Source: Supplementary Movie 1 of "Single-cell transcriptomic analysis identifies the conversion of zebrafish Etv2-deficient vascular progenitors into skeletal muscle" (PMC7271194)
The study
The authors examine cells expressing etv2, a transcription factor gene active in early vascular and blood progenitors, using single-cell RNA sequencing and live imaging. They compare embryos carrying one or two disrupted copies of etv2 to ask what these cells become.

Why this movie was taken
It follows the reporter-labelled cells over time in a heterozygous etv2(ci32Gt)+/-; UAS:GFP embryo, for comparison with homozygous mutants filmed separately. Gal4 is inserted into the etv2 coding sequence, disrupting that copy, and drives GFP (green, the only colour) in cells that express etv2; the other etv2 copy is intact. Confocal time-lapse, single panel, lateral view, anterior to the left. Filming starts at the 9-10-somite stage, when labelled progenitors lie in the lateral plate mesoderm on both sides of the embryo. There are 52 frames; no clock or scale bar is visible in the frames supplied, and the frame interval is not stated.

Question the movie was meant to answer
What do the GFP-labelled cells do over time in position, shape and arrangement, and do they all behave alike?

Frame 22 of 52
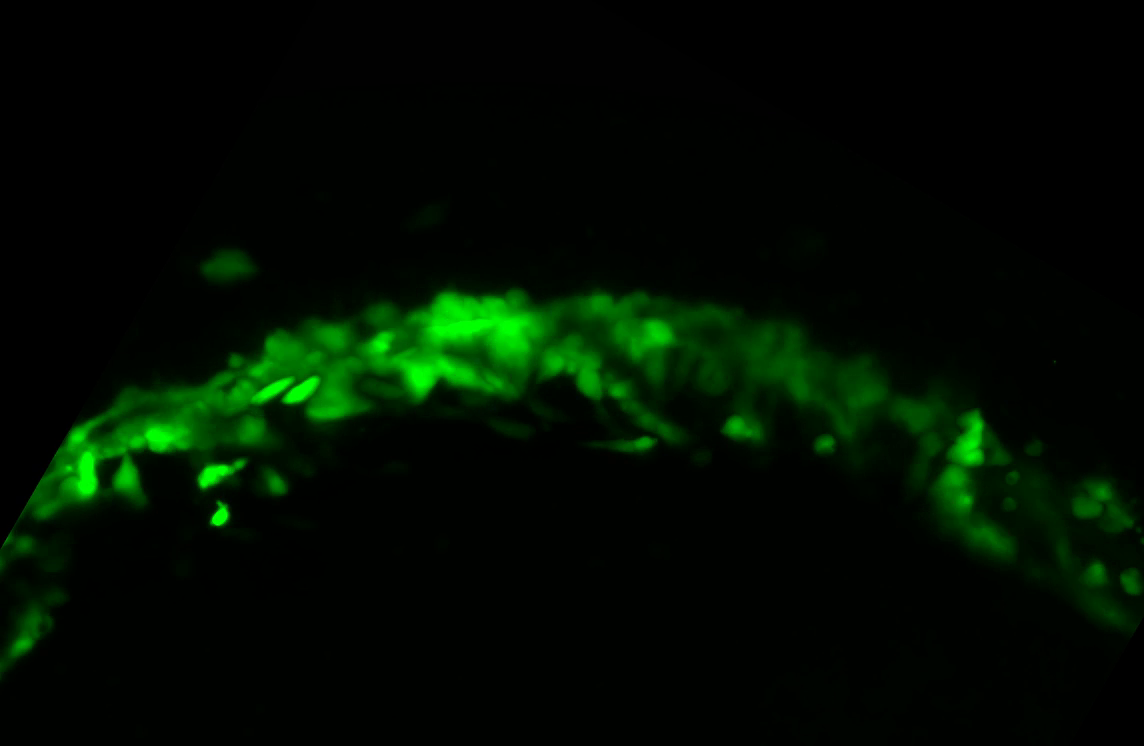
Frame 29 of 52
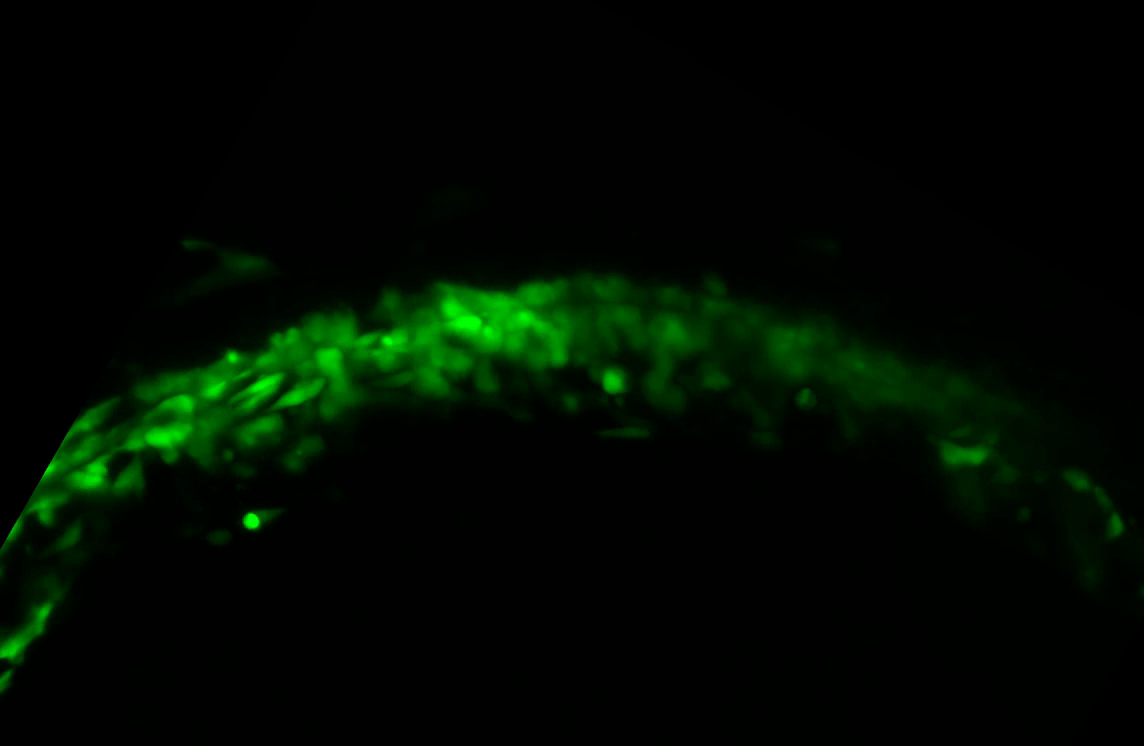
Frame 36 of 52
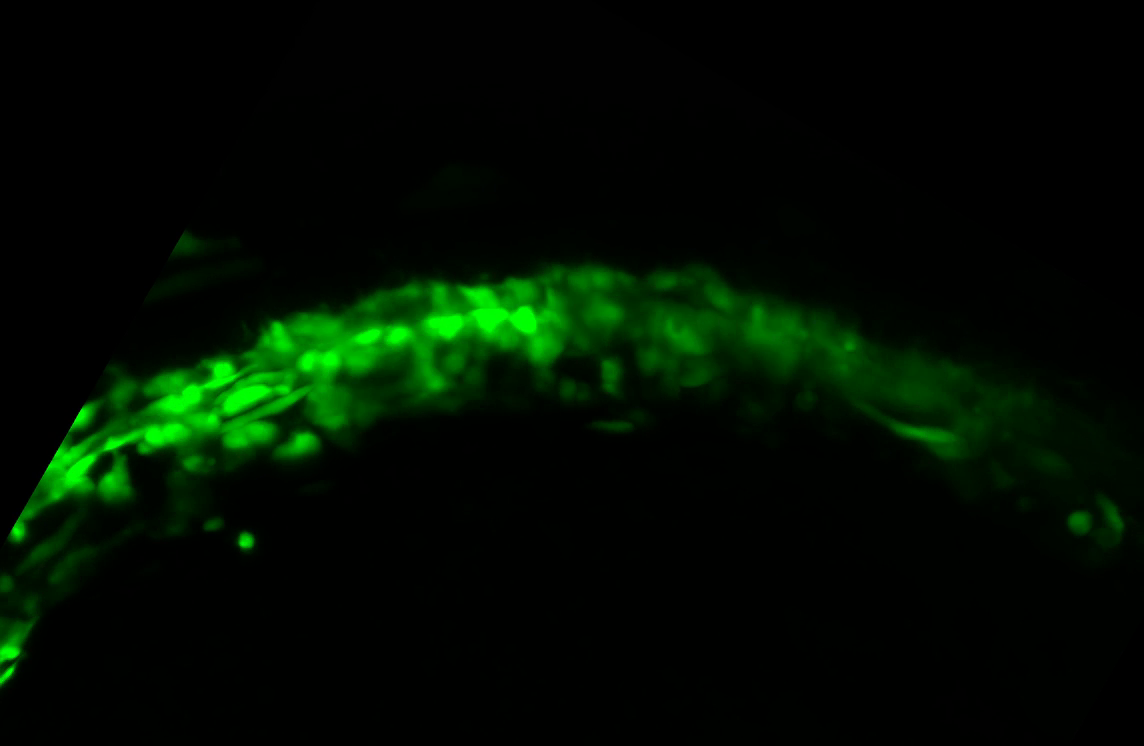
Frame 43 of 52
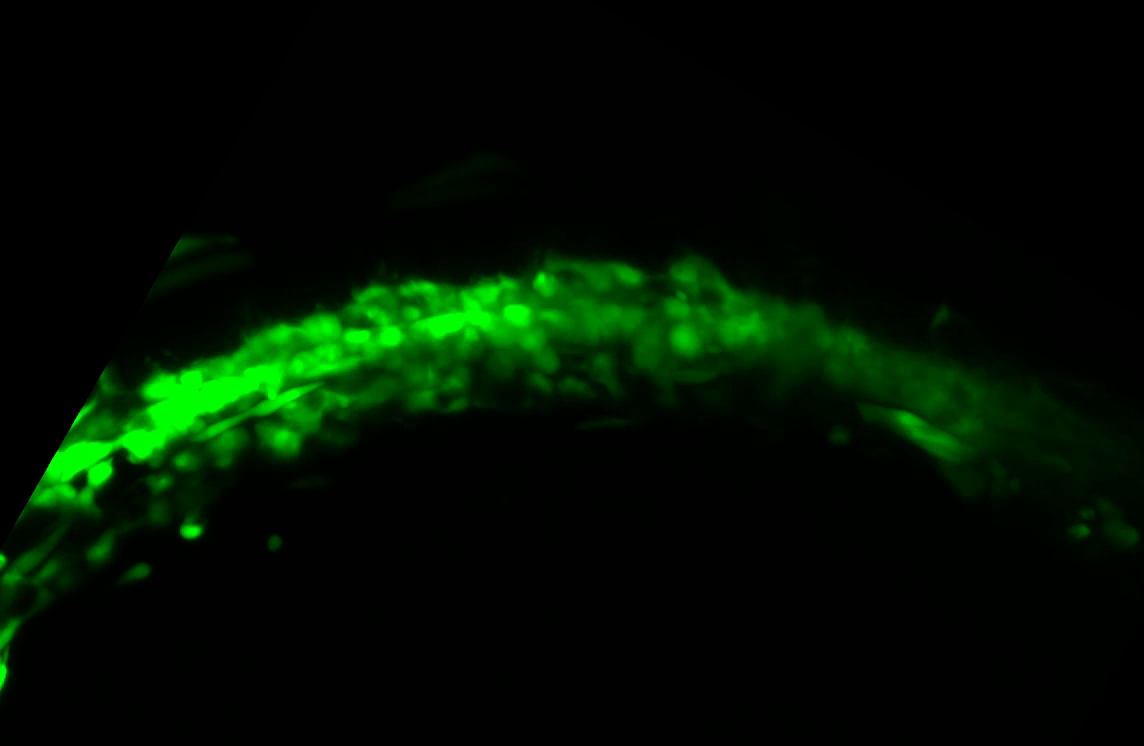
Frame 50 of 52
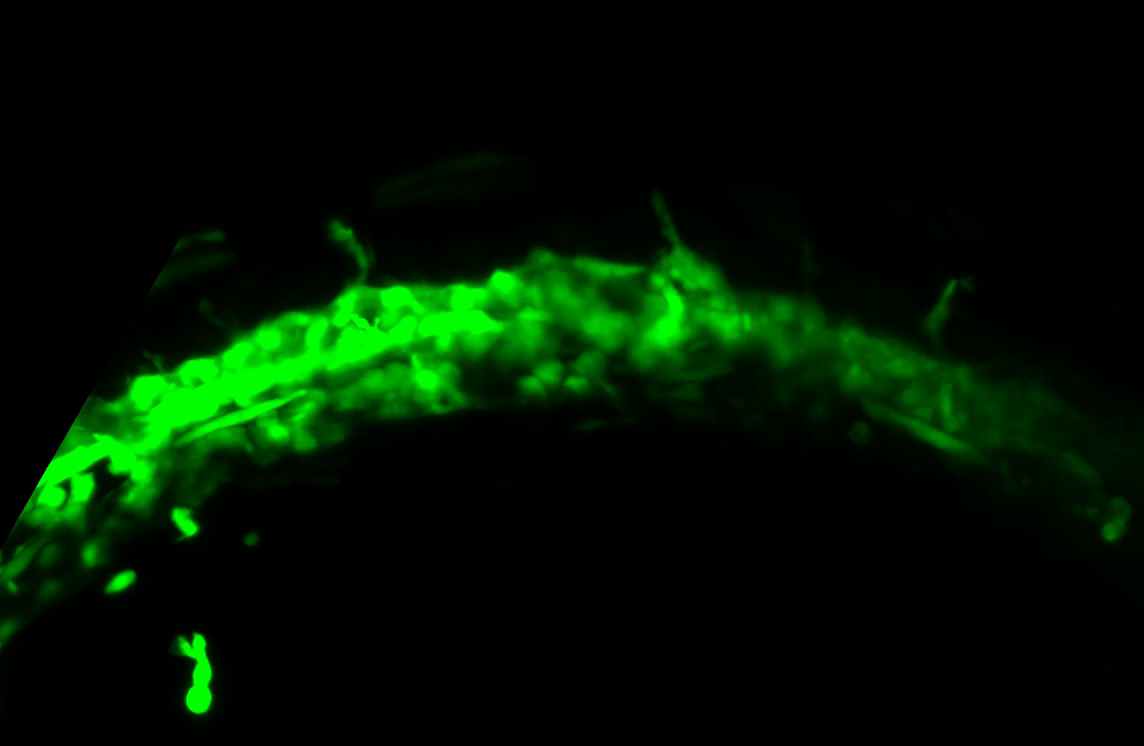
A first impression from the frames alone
A labelled rounded cell body draws out into two fixed parallel fibres in an embryo that still has one intact etv2 copy. The frames show one dim rounded body dorsal to the cord at frames 21-25. It draws out into diverging arms at frames 27-31 and reads as two straight, parallel fibres by about frame 33, with little net movement to frame 52. A second dim cell farther back lengthens severalfold in place between about frames 22 and 50. Endothelial cells would be expected to migrate or join a vessel, whereas stretching along the body axis while anchored fits skeletal muscle differentiation. One body giving two fibres could mean a division followed by differentiation of both daughters, or two overlapping cells. If these are muscle, etv2-promoter-active cells can leave the vascular path with one good copy, either because Etv2 dose is marginal in some cells or because the etv2 locus is normally active in a few somite cells. Origin is not resolved because both are already dorsal when first visible.

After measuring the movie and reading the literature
Stray blood-vessel precursors become muscle fibres
In one fish embryo with a single working copy of a vessel-making gene, two small groups of labelled cells stayed out of the vessels and stretched into fibres; the paper labels one of them muscle and already reports this behaviour.

What is untested comes first. Neither of the two objects carries a muscle marker in this movie, neither can be followed back to the lateral strip, and no embryo with two intact etv2 copies was filmed for comparison.

What is seen: most labelled cells join the axial vessels, but two dim objects well dorsal to the cord turn into long fibres, 2 of 2. The anterior one grows from 59 pixels to at least 134 for its lower fibre alone, where the image edge cuts it. The posterior one grows about threefold, from 45-55 pixels to 145, and shifts little after frame 34. My first measurement of it overstated the growth, because a fixed threshold swells as the cell brightens; the corrected lengths are still noisy around frames 27-33. Growth continues across a display-gain step.

The first reader's 'one body gives two fibres' needs correcting. The anterior body is two touching lobes at frames 15-19, before they overlap as one blob and emerge as two fibres. Two adjacent cells explain this without splitting. The posterior object ends with two ridges, which may be two fibres or one with bright margins.

Fibres also appear in the other heterozygous embryo and in both homozygous embryos filmed.

The paper already says this. Figure 4f, from this movie, labels the posterior fibre 'myoc', and the text describes occasional heterozygous cells forming somitic muscle. Heterozygous fibres overlap a muscle actin reporter, and myod overlaps labelled cells in 11 of 11 heterozygotes. The fast-fibre antibody was shown only in homozygotes.

The cause is inferred. Fibres average 3 in heterozygotes and 18.5 in homozygotes, and the authors report none in reporters with intact etv2. Against a tidy dose rule, another set of heterozygotes ranges from 0 to 22 and a third centres near 12. A later study finds etv2-positive somite progenitors with muscle and endothelial potential in control embryos (PMC10495111), so some fibres could come from somite cells. Reviewers asked for lineage tracing, and the authors weakened their wording to 'suggested'.

What remains unprinted, as far as I read, is that some cells mature side by side. I counted by eye 3 of 6 rounded bodies giving two fibres, one ambiguous and two giving one. No division was caught. Pairing is therefore not a rule, and it adds little to a finding that belongs to the source paper.

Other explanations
(a) Two touching cells each form a fibre: best for the anterior object (0.85), since two lobes precede the blob. Sisters or neighbours: untested. For the posterior object two cells or one: open (about 0.6 for two).
(b) Division during elongation (frames 20-31): 0.07; no such division was seen, but frames are sparse.
(c) Normal etv2 activity in bipotent somite cells: possible contributor (0.25). For: PMC10495111 reports meox1;etv2 double-positive somite cells in control embryos, and GFP+ myod+ cells lie at the somite edge. Against: authors report no GFP+ muscle in intact-etv2 reporters, though a weaker reporter might miss it.
(d) Vessel sprout, neural crest or other cell type: under 0.05; sprouts from about frame 44 leave the cord and run dorsally. Not excluded by a marker.
(e) Projection or gain artefact: under 0.02; growth continues across the gain step.

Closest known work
Nearest: PMC7271194 (source; opened in passages): same movie, the posterior object labelled, same interpretation. Left as new: only the two-lobed stage before elongation. PMC10495111 (opened in passages): zebrafish somite progenitors with muscle and endothelial potential, some etv2+; same choice, opposite direction. PMC3708712 (opened in passages): forced Etv2 turns fast muscle into endothelium; reverse direction. PMC7719722 (keyword search for muscle only): nothing on this fate found.

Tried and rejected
Tracing both objects to the strip (frames 1-16): failed for 2 of 2; one enters at the edge, one first appears dim at about frame 12. Brightness trends: gain step at 24-25. Fixed-threshold lengths for the posterior object: replaced by brightness-scaled ones. Body splitting at 21-31: rejected on the earlier two-lobed stage. Pairing as a general rule: 3 of 6 bodies, rejected. Automatic fibre counts across movies: not attempted, because gain and view differ. One search for paired fibres from a division before differentiation found nothing relevant.

